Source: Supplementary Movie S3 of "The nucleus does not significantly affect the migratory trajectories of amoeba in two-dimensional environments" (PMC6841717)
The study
The authors starve Amoeba proteus for one day, remove the nucleus from half of the cells by sucking it out with a thin glass pipette on a micromanipulator, leave these cells about 15 minutes, and compare the paths of cells with and without a nucleus on flat dishes. The operation injures the membrane and also takes out some cytoplasm. In the tracking experiments, loss of the nucleus was checked afterwards by Hoechst staining.

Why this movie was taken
It is a closer look at the general behaviour of enucleated amoebas, separate from the digitized tracks. According to the caption the cells are enucleated amoebas, and prey are present; the prey species is not given. The image is a single greyscale view with no fluorescent marker, clock or scale bar. Frame interval, playback speed, magnification and time since enucleation are not stated, nor whether one or several amoebas are shown. The 2 s interval of the tracking recordings may not apply here.

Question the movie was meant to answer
How does an amoeba without a nucleus behave, in its shape, its movement on the substrate and its dealings with nearby prey?

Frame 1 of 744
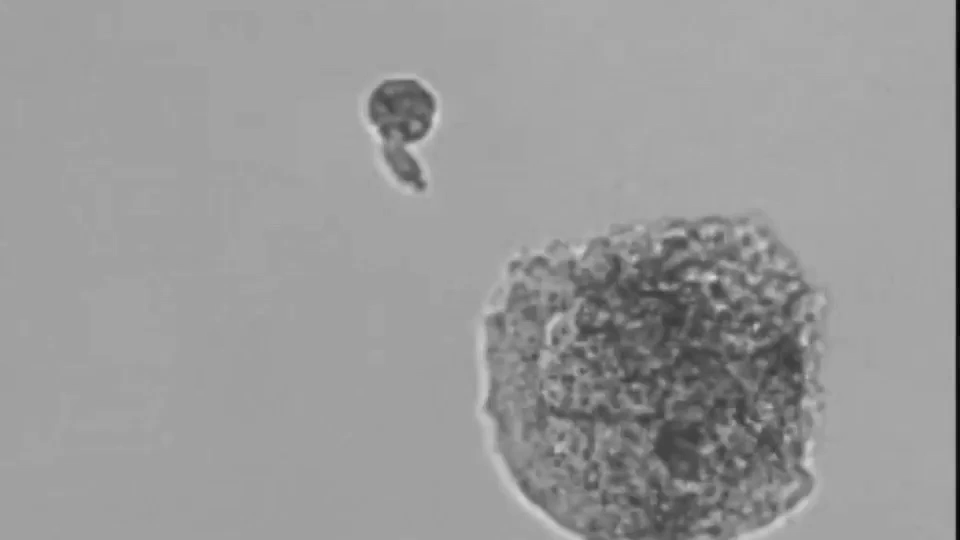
An Amoeba proteus moves by polymerizing and contracting actin beneath its membrane: myosin squeezes the cortex, fluid endoplasm streams toward weak spots, and pseudopodia advance there, gripping the substrate through small adhesion sites. The same cortex builds the cups that engulf prey. None of these machines needs the nucleus minute by minute, but the nucleus renews their RNAs. Reports on the consequence differ: older accounts describe enucleated amoebas that round up, attach poorly and move erratically, whereas a tracking study of 200 of them worked with elongated, firmly attached cells that moved in much the same pattern as nucleated ones (PMC12341899). The movie asks how much shape control, locomotion and prey handling remains, bearing in mind that the pipette also wounded the membrane and removed cytoplasm.

The large cell, which by the caption is an enucleated amoeba, is now compact and roughly rounded, with no long pseudopodium and no obvious front. Part of it lies outside the field, so its whole outline and any tail cannot be judged. Granules, vesicles and probably food vacuoles crowd its interior, while a paler, thinner margin on the side facing open substrate could be a spreading lamella or simply a flattened edge. Its other borders are knobbly, suggesting folded or blebbing cortex. A much smaller body with a round part and a narrow extension lies nearby without touching it; it is probably the prey, though it could be a cell fragment. A single frame cannot show streaming, adhesion or the absence of a nucleus.

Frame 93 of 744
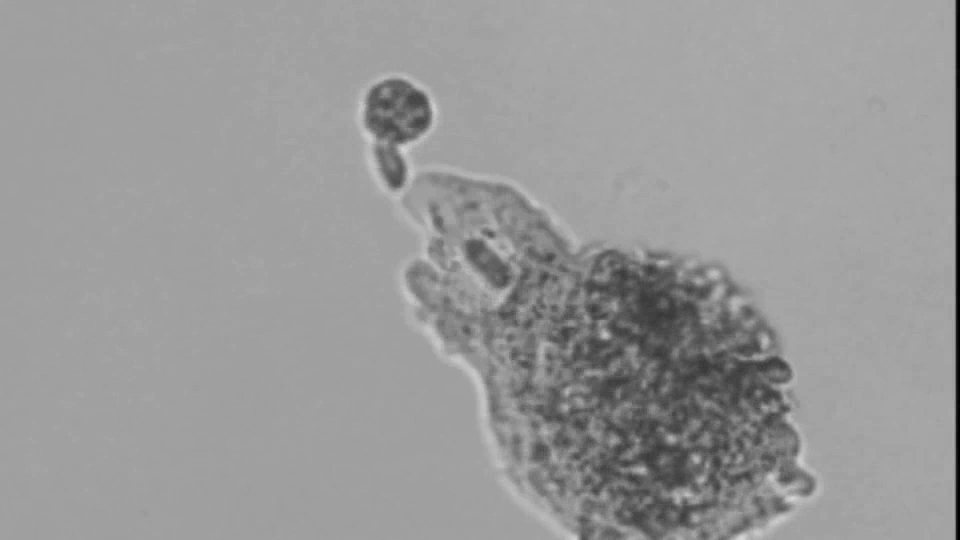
The enucleated amoeba answers prey contact by building a food cup. A small elongate cell, probably prey that swam in, comes to rest end-on against its border. Only then do clear lobes bulge from the cortex on both sides of it, slowly at first, then lengthening past it. The prey now lies between or under the lobes in a paler space, perhaps a forming food vacuole, although a notch at the front leaves closure uncertain.

Contact probably triggers local actin assembly and membrane signalling, while cortical contraction drives granular endoplasm into the new front, as the granules entering the lobes' base suggest. The opposite border becomes more knobbed, like a contracting rear. So, if the nucleus is indeed gone, RNAs and proteins already in the cytoplasm are enough to polarize this cell, at least locally.

The advancing lobe now reaches the other small body, whose narrow part has swung slightly. That part resembles the captured cell, so the body I took for one prey may be two attached cells. The round one stays in place while the pattern of granules inside it keeps changing, as in a live cell turning or churning on the spot.

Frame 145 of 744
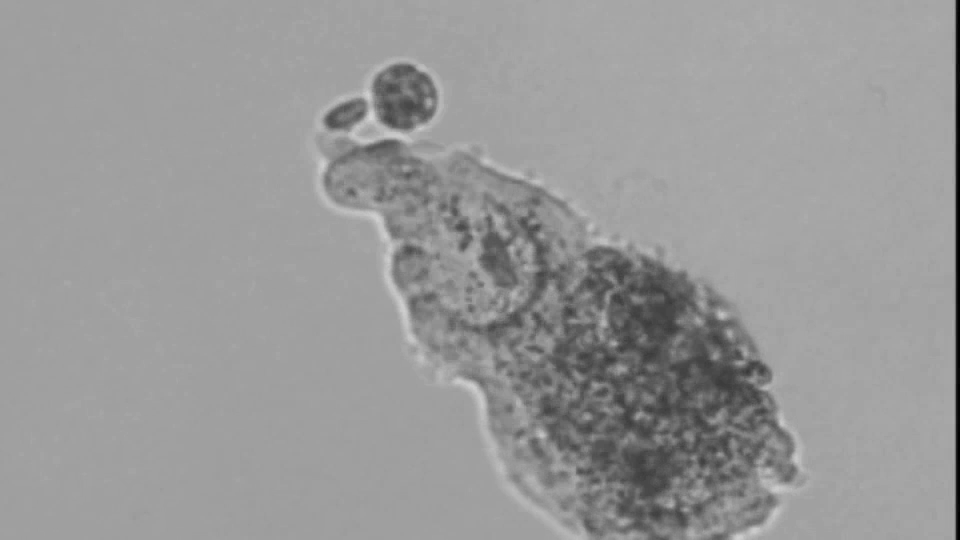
The amoeba carries its first capture toward completion while sending a new pseudopodium to the second target. The lobes first merge across the notch, closing the outline around the prey. The prey then blurs beneath granular cytoplasm, inside a rounded pale area that widens and gains a dark inner rim. This is probably a roomy food cup or young vacuole holding trapped water, though a top view cannot prove that its membrane has sealed.

Only after the notch closes does the farther lobe narrow into a blunt tip and push past the paired bodies, nudging the round one aside by about a quarter of its diameter, with granules following into the tip. This suggests that cortical contraction is still driving endoplasm forward: the main body lengthens and some rear knobs shrink, but the visible rear flank hardly advances, and the rear tip lies outside the field. Small clear blebs on the flank fit local pressure under a weak cortex.

The narrow body swings around the round one, supporting two cells in contact. A thin clear sheet now borders them, perhaps the start of a second cup, but neither is engulfed.

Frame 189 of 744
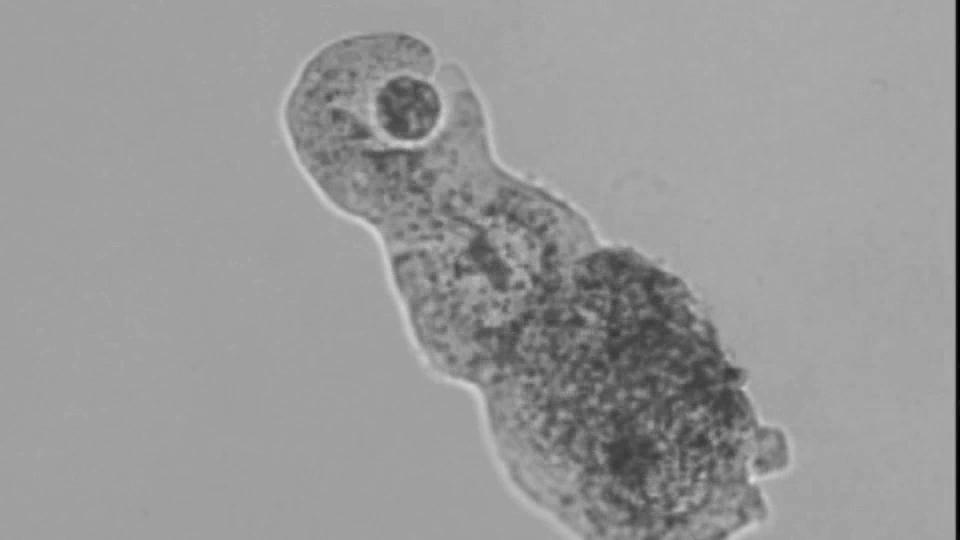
The enucleated amoeba is wrapping a second prey-sized target before its first capture has been cleared from the front. The thin clear sheet proves to be the start of a cup: it swells beside the paired bodies, fills with granules and absorbs the earlier blunt tip. A second, clear-tipped arm then rises on the other side, and both arms rapidly curl around the round body, leaving only a narrow gap. The round body moves by only about a fifth of its diameter, and toward the amoeba, so the arms advance around it rather than pushing it away; its internal pattern keeps changing, so it is probably still alive. The narrow body disappears against the first arm; a dark streak there may be it, now covered or enclosed.

Actin at the cup rim probably shapes the arms while cortical contraction supplies endoplasm. The rear flank draws inward and the front grows longer, supporting that coupling without a nucleus. The first prey remains visible, but its pale surround loses its sharp rim, perhaps through vacuole shrinkage, rearranged cytoplasm or a focus change.

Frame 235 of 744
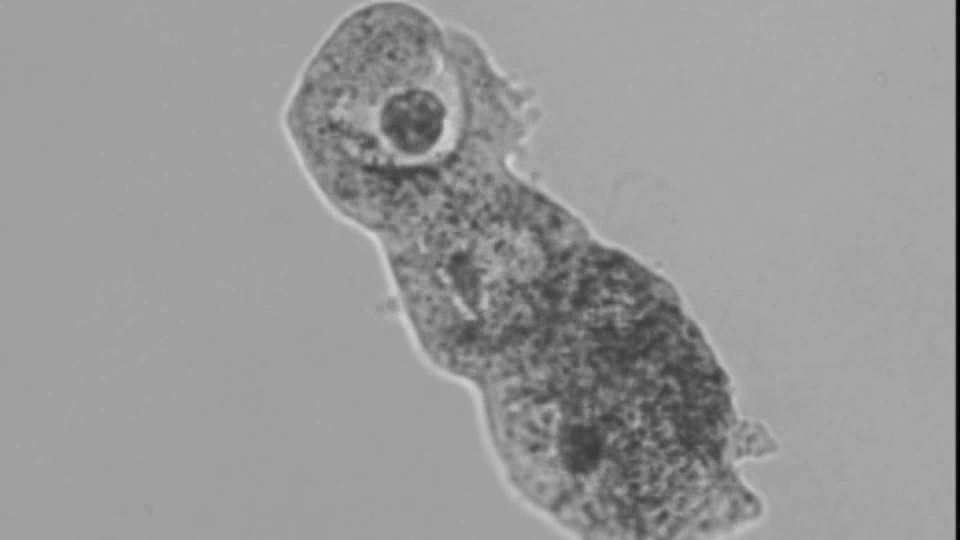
The enucleated amoeba brings its two cup arms together around the round prey, so a second capture nears completion. The narrow gap first becomes a thin bright seam where the arms touch. Later the seam shortens and fades beside the prey while a pale space widens around that side, though its outer end is still traceable. The arms may only be pressed together, so membrane fusion remains unproven. The space is probably trapped water in a young food vacuole. The prey stays in place within it, but its granules and small surface notches keep changing position, so it is probably alive and turning inside the cup.

As the space widens, the thinner arm's outer flank wrinkles into small projections, perhaps surplus membrane over a contracting cortex, or small blebs. The front advances slightly and the rear flank draws in a little, so much of the cell's activity now goes into capture rather than travel.

Granules enter the formerly clear rear margin, and a dark round inclusion drifts toward it, showing that deep cytoplasm still moves. It may be an older food vacuole; this view cannot identify it. The first prey shifts rearward beside a bright slit, still recognizable.

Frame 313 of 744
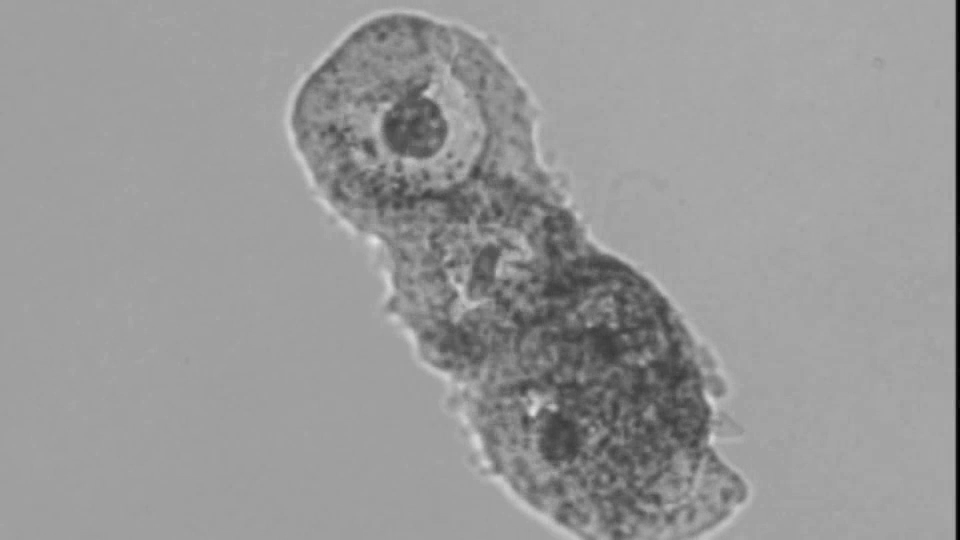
The enucleated amoeba pauses its advance and tightens its whole surface while its second food cup settles into a rounder compartment. Small projections, earlier limited to the thinner cup arm, appear first along the opposite mid-flank and later down the rear flank, whose smooth clear margin is lost. The front draws back slightly and the body shortens a little, so cortical contraction, perhaps with weakened adhesion, probably folds the membrane. The wrinkling is therefore not just a local effect of cup closure, as I suggested.

The thinner arm broadens and its notch with the body fills in, joining it more fully to the main cell. The pale space around the round prey widens, but the bright seam persists, so sealing remains unproven. A short dark extension appears on the prey near the seam, possibly its narrow partner.

The first prey stands out again as an oblong body edged by irregular bright clefts, suggesting a reshaped, closer-fitting vacuole. The dark rear inclusion drifts only slightly, so streaming is weak there.

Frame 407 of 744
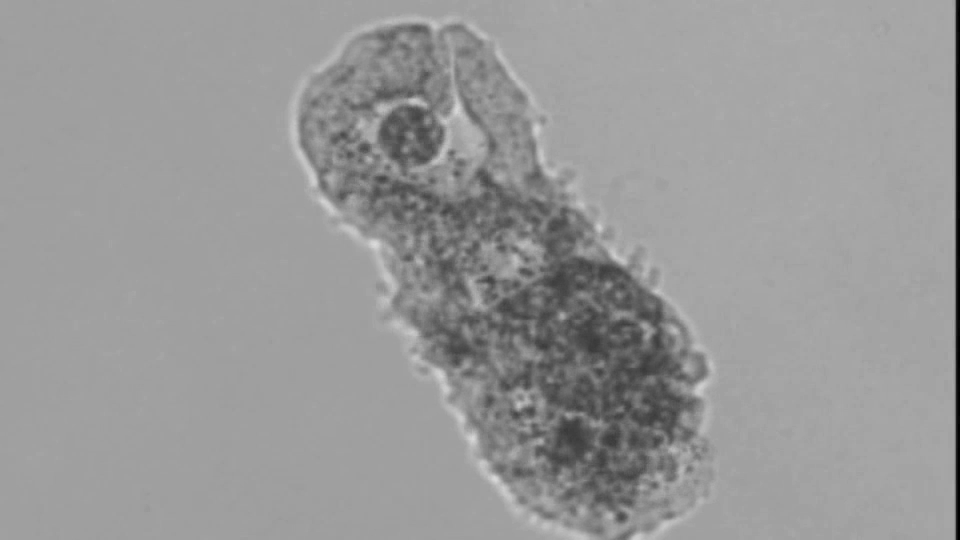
The first prey is apparently still alive inside the amoeba: it turns from lengthwise to crosswise, tilts, shifts within its bright clefts, shows only as a small dark patch at their edge, then is lost from view. The nearby dark inclusion hardly moves, so streaming is an unlikely cause; the prey is probably swimming in a fluid-filled vacuole. It may now lie out of focus, and neither escape nor digestion can be claimed. The round prey is active too: it stays in place while its internal pattern keeps changing.

The second food cup is not visibly sealed. Its seam now runs from a notch in the front border to the pale space, which narrows to a wedge beside the round prey. The arms therefore still look separate at this focus, and water may be leaving between them, although they could be joined above or below it.

The enucleated amoeba still does not advance. Its front recedes slightly, the clear rear-flank lobe withdraws, and new finger-like projections rise along the mid-flank, consistent with continued cortical contraction folding surplus membrane.

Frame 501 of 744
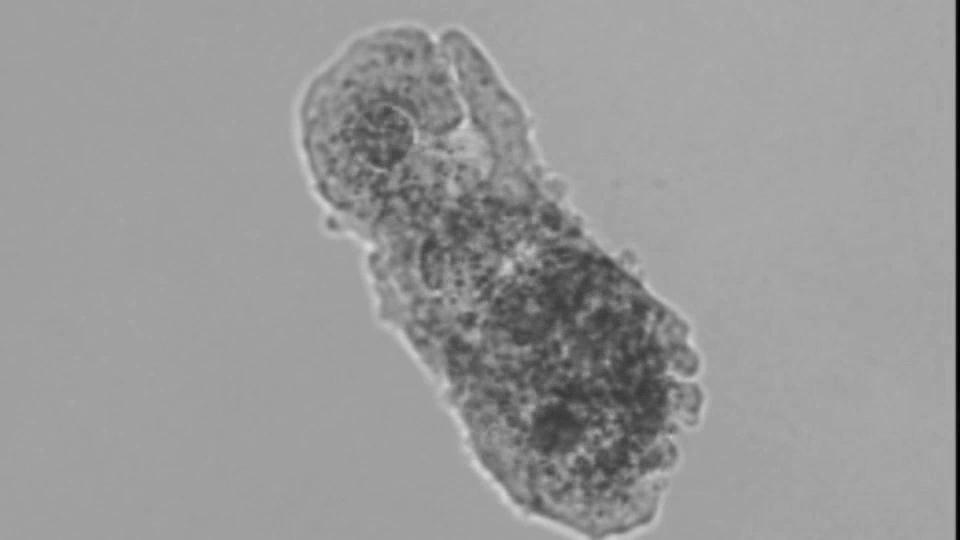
The enucleated amoeba draws its second food cup tightly around the round prey while still making no advance. The bright space around the prey shrinks to a thin ring, and the first arm bulges between the prey and the remaining pale wedge, which granules then invade. The prey, its interior pattern still changing, is carried away from the seam and deeper into the first arm by nearly half its diameter, as expected if that arm now holds it in its own vacuole. Water loss and membrane withdrawal probably give a close-fitting vacuole, though focus also alters the rim. The seam still reaches the front notch, but it no longer clearly leads to the prey, so this open cleft does not show that the prey's own compartment is unsealed.

An elongate body, probably the first prey, reappears beside the flank, turns lengthwise and then changes little. This argues against escape; it may be tiring or tightly held.

The rear flank draws in and divides into rounded knobs separated by deep clefts, resembling the folded tail of a contracting amoeba, while several mid-flank projections shorten. Contraction thus becomes more rear-biased, without productive forward flow. Another small cell, probably prey, passes at a distance without visible response.

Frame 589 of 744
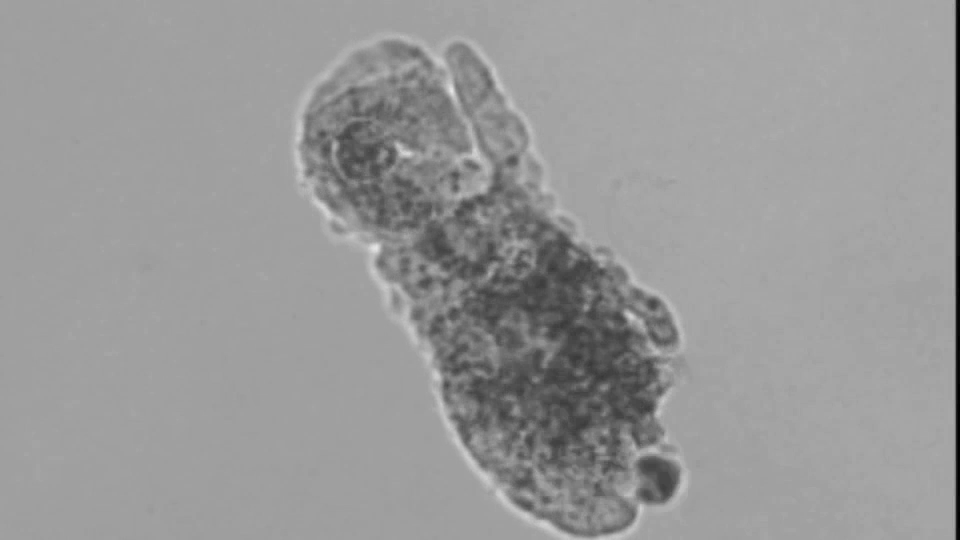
The enucleated amoeba expels the dark round inclusion carried in its rear. The inclusion stays nearly still for most of the interval. Near the end it moves toward the rear flank within a few images, its outline sharpening inside a thin pale border, until it lies close under the surface. In the next image it is outside, as a similarly dark, slightly smaller ball touching the flank, and no dark body remains within. A. proteus normally voids indigestible remains near its tail by fusing the old vacuole with the surface, so this is best read as egestion without a nucleus. The opening of the membrane falls between two images and is not itself seen, and the ball's content is unknown.

The rear narrows and its knobs rearrange: one fills with granules into a larger finger while its neighbour shrinks, as expected of contracting, folding cortex. Late on, a clear cap lies ahead of the granules at the front, perhaps fluid pressed under the membrane by that contraction, but the front does not advance.

The pale wedge closes down while the seam becomes a deep cleft, leaving the thin arm a nearly separate, shrinking lobe rather than visibly fused with its partner. The round prey stays tightly held; the first prey is again lost from view.

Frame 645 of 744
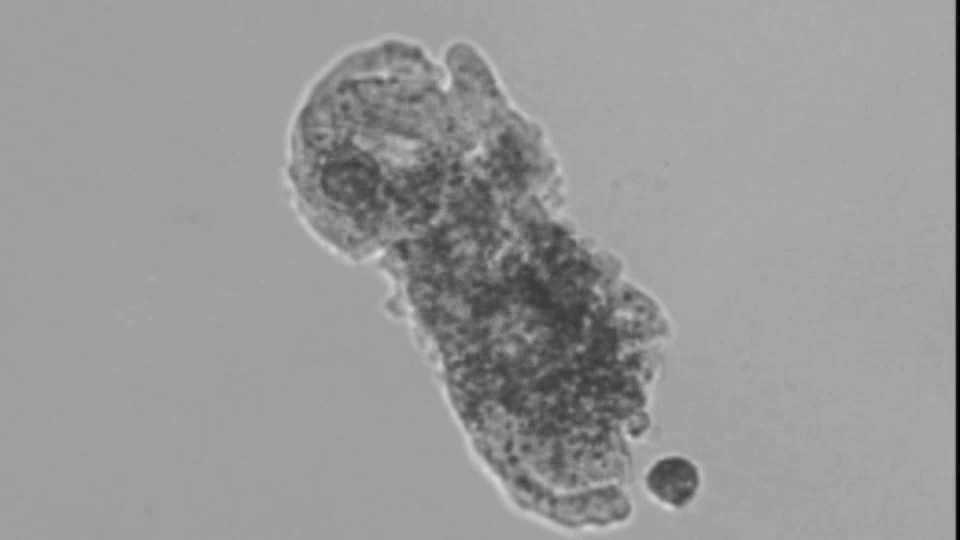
The enucleated amoeba separates from the ball it expelled and pushes cytoplasm back toward its front. The ball moves off the rear flank by less than its own diameter early on, then drifts only slightly, and its internal pattern stays fixed, unlike the prey's. It is therefore inert, as expected of egested remains.

Granules then crowd into the base of the thin arm, which broadens as its cleft with the other arm shortens from the inside outward to a shallow front notch. The arm is being refilled instead of shrinking further; membrane fusion or mere pressing together could both close the cleft. Granules also enter much of the clear front cap, as expected if contraction drives endoplasm forward, while the rear tip draws in slightly and a bright fold crosses it. The front bulges sideways but hardly advances, so flow still yields little travel.

The round prey shifts slightly rearward and loses its bright ring, through a tighter vacuole, covering granules or focus.

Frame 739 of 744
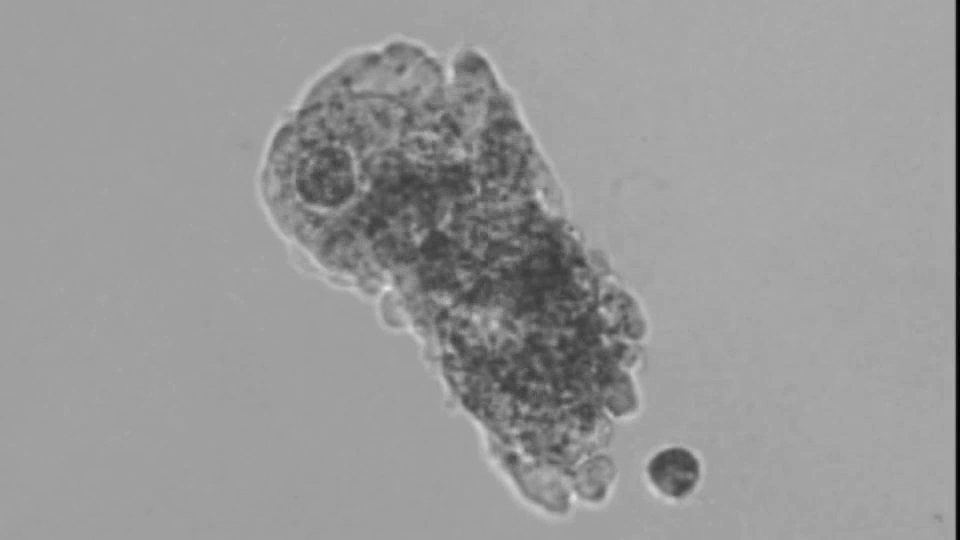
The enucleated amoeba ends by turning its forward flow sideways. Dark granular endoplasm moves into the front, filling most of the remaining pale space and broadening the waist, while the front's side wall bulges out gradually behind a clear margin. The leading edge between the two arms barely moves and the notch remains. Rear contraction probably still supplies the pressure, and the cortex yields at the side: the tail tip draws in, its bright fold deepens to split it into two clear knobs, and a rounded, bleb-like lobe swells at the waist.

The round prey travels outward with the bulge and regains a sharp bright ring. Granules or focus therefore probably hid the ring earlier, rather than loss of the space around it. Its movement with the cytoplasm supports a vacuole inside the cell. Its internal pattern still changes faster than that of the granules around it, so it is probably alive and digestion is not evident. The expelled ball stays nearly still.

A free elongate swimmer, close in size and shape to the first prey, appears about a body length from the flank and is gone at once; no lobe forms toward it, perhaps because it never touches the cell.

So this cell still polarizes, captures prey and streams, but travels little. Without a nucleated cell here, the movie cannot assign that deficit to nuclear loss, wounding or feeding.

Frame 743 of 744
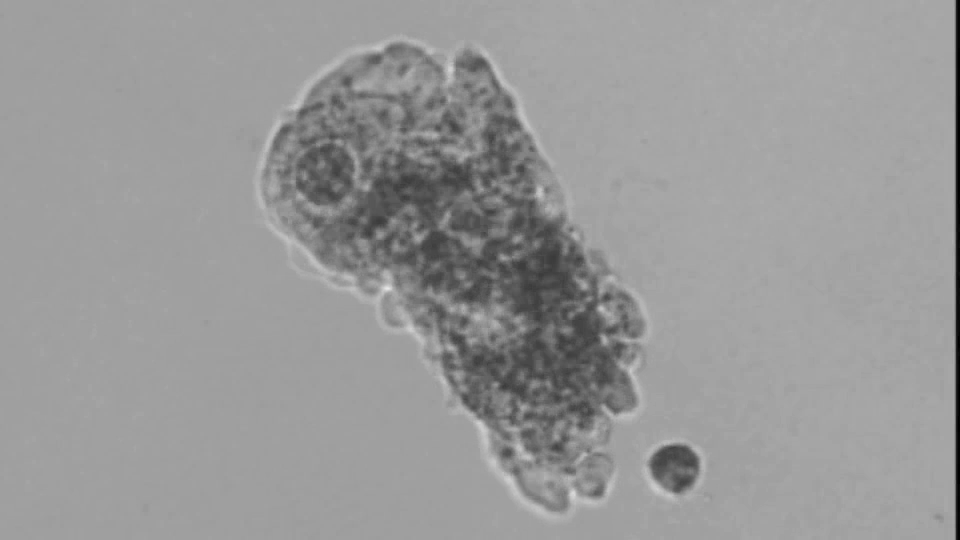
The enucleated amoeba keeps its shape over this last, very short interval while its interior still stirs. The front notch, side bulge, flank knobs and split tail hold their places, but granules in the mid-body rearrange and an oval, darker body with a pale surround becomes distinct among them. It is probably a food vacuole carried or rotated into view, possibly the one holding the first prey, which was last seen nearer the flank. A small focus change could reveal it too, and transmitted light alone cannot identify it.

Movement inside a steady outline suggests that the endoplasm stays fluid while the cortex bears the pressure without giving way over this time. The round prey keeps its bright ring and its place in the bulge, and the dark ball shows no swimming, so neither reading changes. The interval is too brief to show whether the sideways flow has stopped.

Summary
Amoeba proteus moves when actin-myosin contraction of its cortex drives fluid endoplasm into pseudopodia that grip the substrate; local actin assembly shapes the same cortex into food cups. The movie has no clock, so times are frame numbers. The amoeba, enucleated according to the caption, starts compact, partly outside the field and without a clear front (frame 1). Contact with an elongate prey is followed by lobes that enclose it (by 93-145). The body elongates and two arms wrap a second, round target (145-235). Advance then stalls: the surface wrinkles (313), a cleft between the arms stays open (407) and the rear folds into knobs (501). Both captured prey stay active: the first turns within its clefts (313-407), and the round one's internal pattern keeps changing to the end while its compartment tightens. A dark inclusion travels to the rear flank and is next seen outside as an inert ball (573-589), which separates (645): egestion. Finally granules refill the thin arm and the front bulges sideways, carrying the round prey with the cytoplasm (645-743). Contraction probably supplies the pressure throughout, but actin, myosin and adhesion were not imaged.

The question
The movie answers partly. This amoeba changes from compact to elongated (1-189), later becoming wrinkled and knobbed (313-743). It extends its front toward and around prey early on, but afterwards flow yields bulging and little travel (235-743). It responds to prey that touch it or lie close ahead of its advancing front: one is apparently internalized (93-145) and a second enclosed (145-235), later moving with the cytoplasm (739). Free cells that pass without touching draw no visible response (437, 717). It also voids an old inclusion (573-589). Membrane sealing is not shown, and the prey's continued motion argues against digestion within the movie. Capture machinery therefore works for this period in this cell. Enucleation rests on the caption, and one cell with no nucleated control cannot show whether poor travel reflects nuclear loss, wounding, cytoplasm loss or feeding. Nuclear loss alone need not stop travel: the study's digitized cytoplast follows a long path, and other work on 200 enucleated amoebas found migration patterns like those of nucleated cells (PMC12341899).

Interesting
First, the round target moves only about a fifth of its diameter while two arms curl around it (145-189), and the arms later stay separated by a cleft (407-589), yet the prey is drawn deeper into one arm (407-501). Cup shaping may be guided by prey signals, such as the prey's own movement, and not need arm-to-arm fusion at the front. Confidence: high for wrapping, low for guidance. Test: offer inert beads, immobilized prey and live prey to both cell types, with membrane dye and three-dimensional imaging.

Second, travel stalls and wrinkling spreads over the flanks after the second capture (235-407). Contraction may exceed adhesion, leaving surplus membrane. Confidence: high for the sequence, low for the cause. Test: image adhesion by interference reflection, inhibit myosin, and compare fed, unfed, sham-operated and enucleated cells.

Third, a dark inclusion lies still, then reaches the rear flank and is outside within a few images (573-589). Egestion continues in this cell, and it is fast compared with the stalled locomotion. Confidence: high for expulsion, low for what the ball contains. Test: label food vacuoles before enucleation and follow their release with faster, multi-plane imaging, comparing nucleated cells.

